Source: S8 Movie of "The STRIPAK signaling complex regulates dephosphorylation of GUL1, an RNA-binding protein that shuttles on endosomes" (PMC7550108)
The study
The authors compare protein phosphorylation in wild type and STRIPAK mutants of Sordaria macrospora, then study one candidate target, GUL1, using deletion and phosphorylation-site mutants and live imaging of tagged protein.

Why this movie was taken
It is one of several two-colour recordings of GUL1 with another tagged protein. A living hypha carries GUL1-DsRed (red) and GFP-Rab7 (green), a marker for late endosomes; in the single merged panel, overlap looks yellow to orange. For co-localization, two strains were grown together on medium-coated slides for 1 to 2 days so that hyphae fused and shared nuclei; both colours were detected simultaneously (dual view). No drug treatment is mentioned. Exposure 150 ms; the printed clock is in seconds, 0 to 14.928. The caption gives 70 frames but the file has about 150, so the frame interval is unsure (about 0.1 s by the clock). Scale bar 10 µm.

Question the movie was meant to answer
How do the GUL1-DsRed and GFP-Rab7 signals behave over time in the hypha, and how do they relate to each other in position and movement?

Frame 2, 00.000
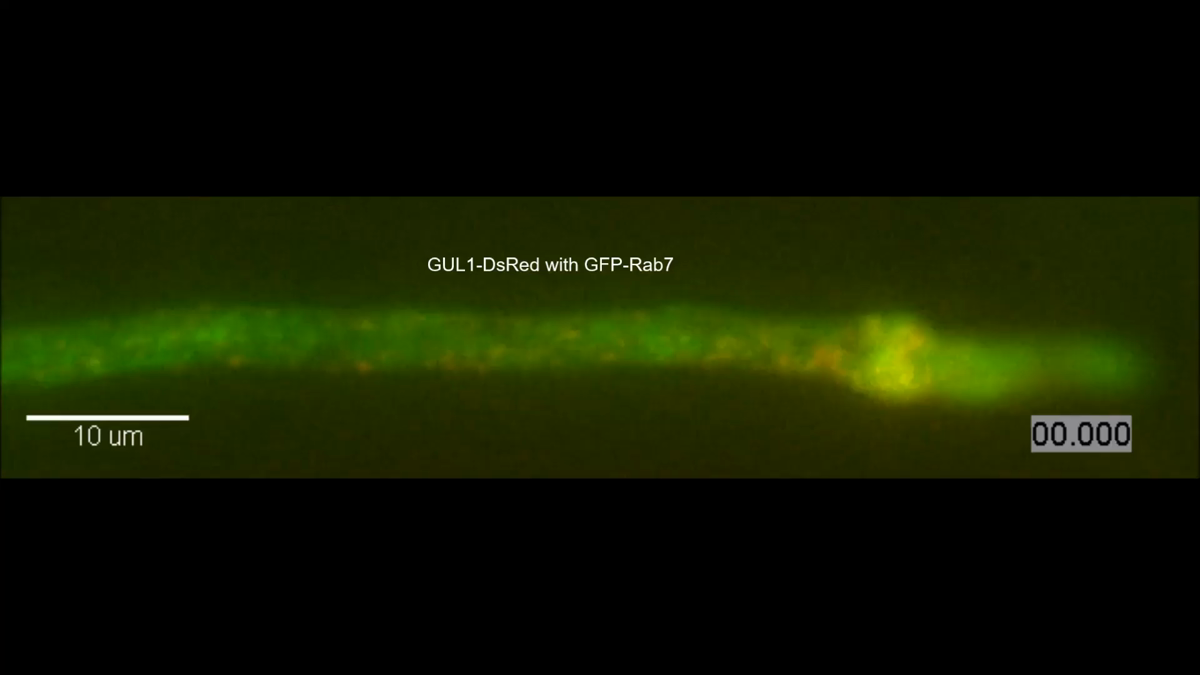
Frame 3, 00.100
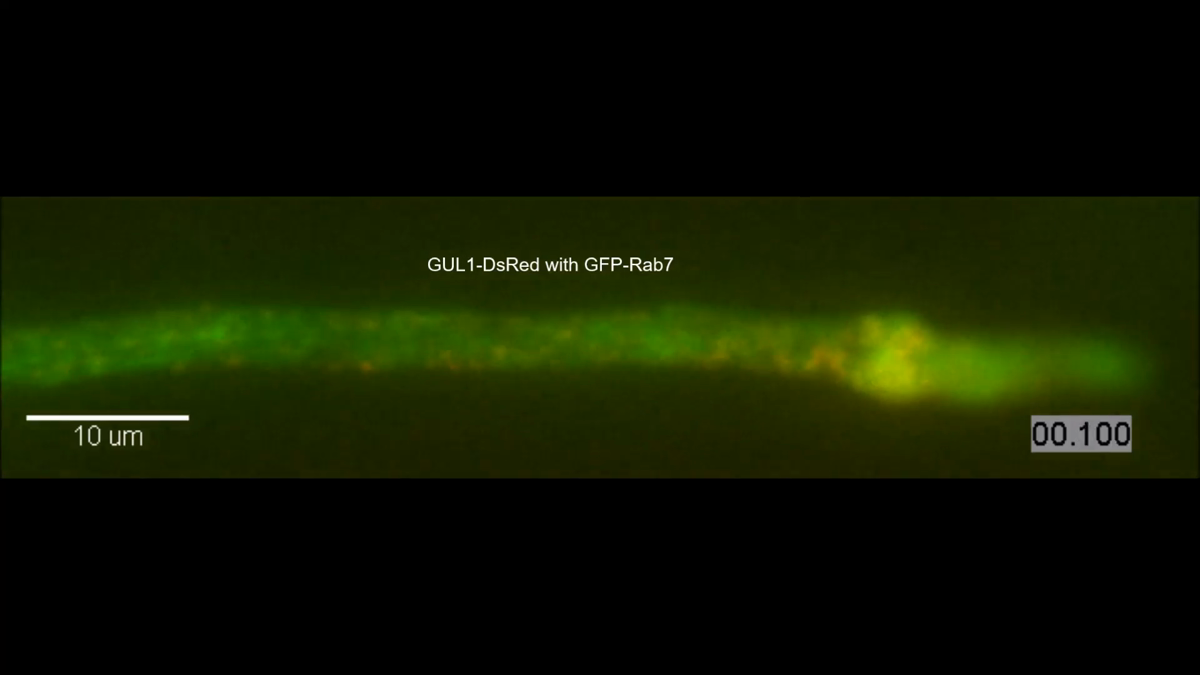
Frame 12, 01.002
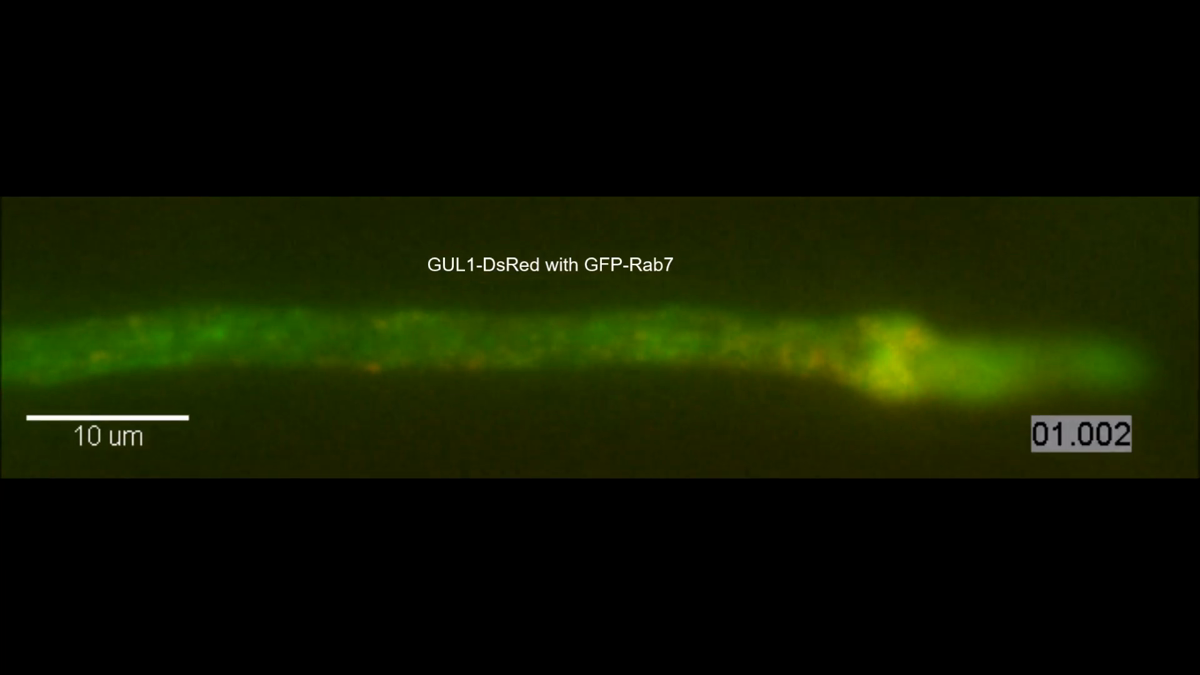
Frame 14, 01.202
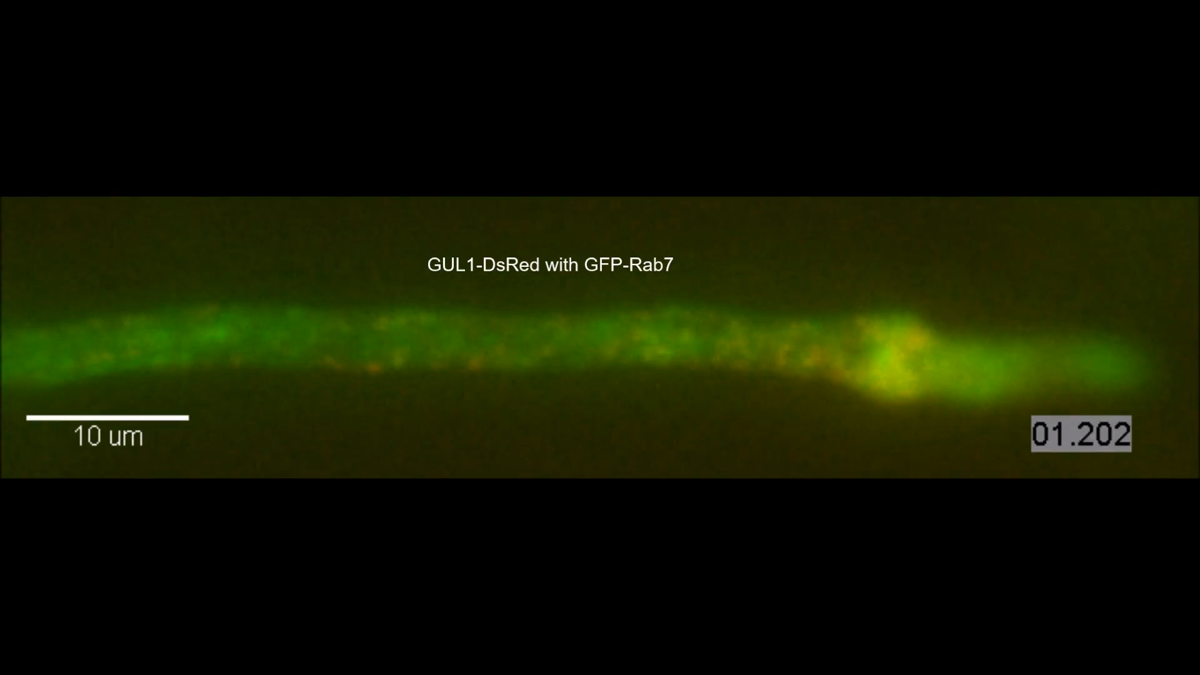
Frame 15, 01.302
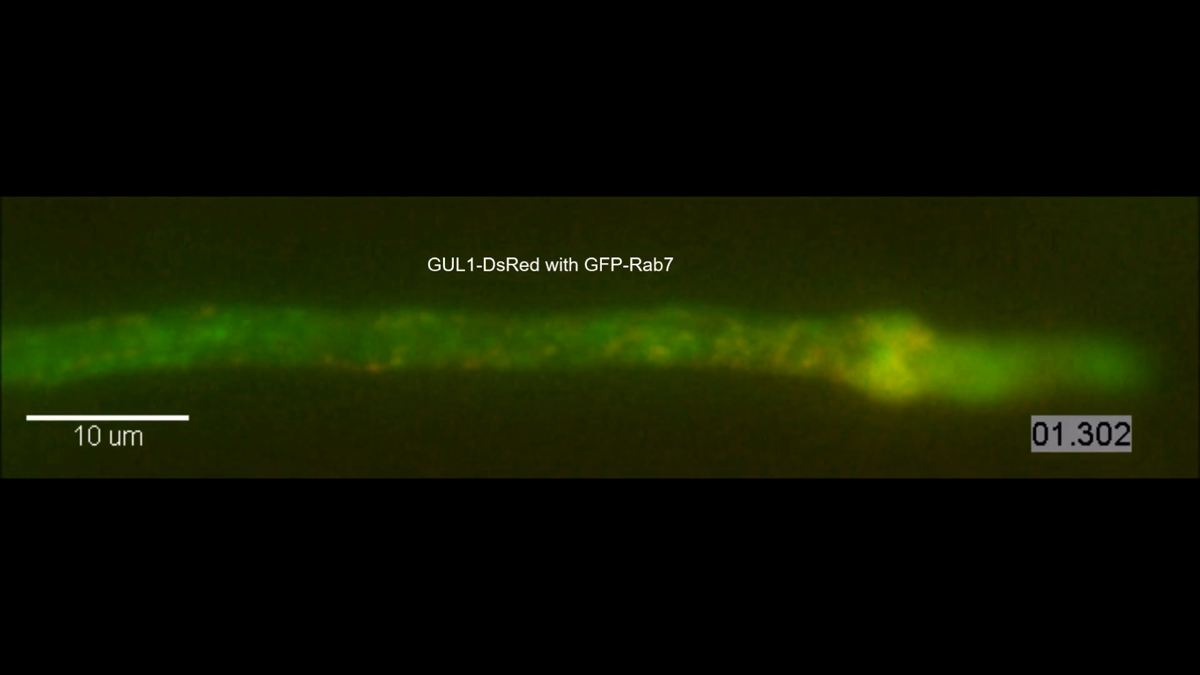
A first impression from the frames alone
A stationary GUL1-rich, Rab7-poor zone persists next to the swelling while individual particles change. The frames show GUL1 specks crowding this stretch from the first to the last frame, although single specks rearrange and GUL1 signal falls to about a third. Rab7 is weaker here than in the mid-hypha region on one side and the swelling on the other, so bright late endosomes are unlikely to hold GUL1 there. Inference: local retention fed by exchange, for example particles slowing at a septum, a fusion or branch site, a microtubule-organising region or a cluster of nuclei. The background does not predict a fixed GUL1 zone. A longer optical path near the swelling could explain part of it, but would not explain weak Rab7 in the same place.

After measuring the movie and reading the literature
GUL1 brightens toward a swelling in one hypha
In one fungal hypha the RNA-binding protein GUL1 gets steadily brighter toward a swelling and stays so for 15 seconds while its particles come and go, but this stretch is the shoulder of a gradient that peaks in the swelling, and the late-endosome marker there is low only compared with some neighbouring stretches.

First, what is missing: the retention idea needs free DsRed, photobleaching, and septum, nuclear or microtubule markers, none available. The slowing test that could be run came out against slowing across the zone and for it only in the last few micrometres. Everything below rests on one hypha.

GUL1 is an RNA-binding protein that travels along microtubules in Sordaria hyphae. The first reader saw a fixed, GUL1-rich, Rab7-poor stretch beside a swelling.

The red enrichment is seen. GUL1 there exceeds mid-hypha in 150 of 150 frames, by 1.5 times early and 1.8 times late, while DsRed bleaches to about a third. Width and green do not rise in step, so thickness does not explain it; spill from the swelling reaches only the inner part. Particles change: tracks cross the stretch and its outer half turns over about as elsewhere.

The rest is weaker. There is no bounded zone: GUL1 climbs over more than 30 µm and is higher still in the swelling in 150 of 150 frames. Rab7 is below mid-hypha in all frames but below far hypha in only 94. Late, when red interferes least, zone green exceeds 3 of 5 equal windows. Against this, subtracting 0.48 of red makes the early zone the lowest window, narrowly; with 0.31 it is not. The correction is uncertain because moving green is a near-constant half-strength copy of moving red, which suggests colour leakage, while the bulk estimate is 0.31.

Slowing is limited. Peak projected speed is at or below 0.62 µm/s in 4 of 5 blocks in the inner zone, with a larger static share. The outer zone, at 1.25 µm/s, lies within the 0.94-2.5 elsewhere. The hypha bends out of focus and my focus test failed.

None of 5 other movies shows the combination. S7 has a shallow tipward rise, S2 a bright block behind the tip, S9 a moving clump, and Rab7 alone is patchy.

The paper calls GUL1 particles evenly distributed; Fig 8 gives about 5% Rab7 co-localisation, and the passages read do not discuss this stretch. Its strain list includes one with both tags, so a fusion-site gradient need not apply. The nearest paper opened reports local, stress-linked GUL-1 aggregates in Neurospora; a gradient peaking at a swelling is all that is left as new.

Verdict: seen, a GUL1 gradient peaking at a swelling in one hypha. Untested, why. Probably ordinary.

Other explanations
1. Specific retention zone excluding Rab7 (first reader). For: persistence and exchange, inner-zone slowing, lowest crosstalk-corrected green early. Against: no boundary, richer swelling, no outer-zone slowing, green near hypha median late. About 10%.
2. Thickness and halo from the swelling. For: fits the last 2-3 µm. Against: fails at 6-10 µm. About 10% as sole cause; likely contributor.
3. Supply gradient from a fusion site in a heterokaryon. For: graded profile. Against: strain TVS94A1 carries both tags, so this hypha need not be a heterokaryon. About 10%; untestable here.
4. Stress-related GUL1 aggregates: known in Neurospora under nitrogen limitation. Untested.
5. Uneven illumination: red background flat (25.7, 24.7, 26.3, 27.2), green does not follow. Below 5%.
6. Channel crosstalk: moving green is a near-constant 0.43-0.51 copy of moving red in all regions while red bleaches threefold (correlation 0.58-0.83). This suggests leakage or video colour mixing; real co-transport is not formally excluded, and the bulk loss of green against red gives a lower slope, 0.31. It affects the Rab7 reading, not the red gradient.

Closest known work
Nearest opened: PMC10512220 (passages; Neurospora GUL-1): distributed through the cell as soluble protein, aggregates, moves on microtubules, and associates with perinuclear/ER regions under stress. Same: local, variable GUL-1 accumulation. Differs: no gradient or swelling. What is left as new: only a tip-region GUL1 gradient peaking at a swelling in one Sordaria hypha.
PMC7550108 (source, opened in passages): same recording; shuttling and low Rab7 co-localisation, no local zone.
PMC5415202 (opened, passages; Ustilago Did2): static spots beside shuttling endosomal particles, Rab7 mainly static. Differs: protein, fungus, no swelling.
PMC9249222, PMC4466420: search openings only, not opened; background on endosomal mRNP transport.

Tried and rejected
Global bleaching as cause: rejected, ratio persists 150/150 frames. Thickness or halo alone: rejected for the outer zone. GFP bleed into red: too small. Rab7-poor as a clear special property: not supported late (3 of 5 windows are lower), but corrected early green is the lowest, so not fully rejected. Real Rab7 co-transport in moving green: doubtful. Slowing across the whole zone: rejected; only the inner part. Focus test by edge width: failed, returned zeros in many columns, so says nothing. First S7 mask caught the clock, redone. First kymograph script crashed, rerun.

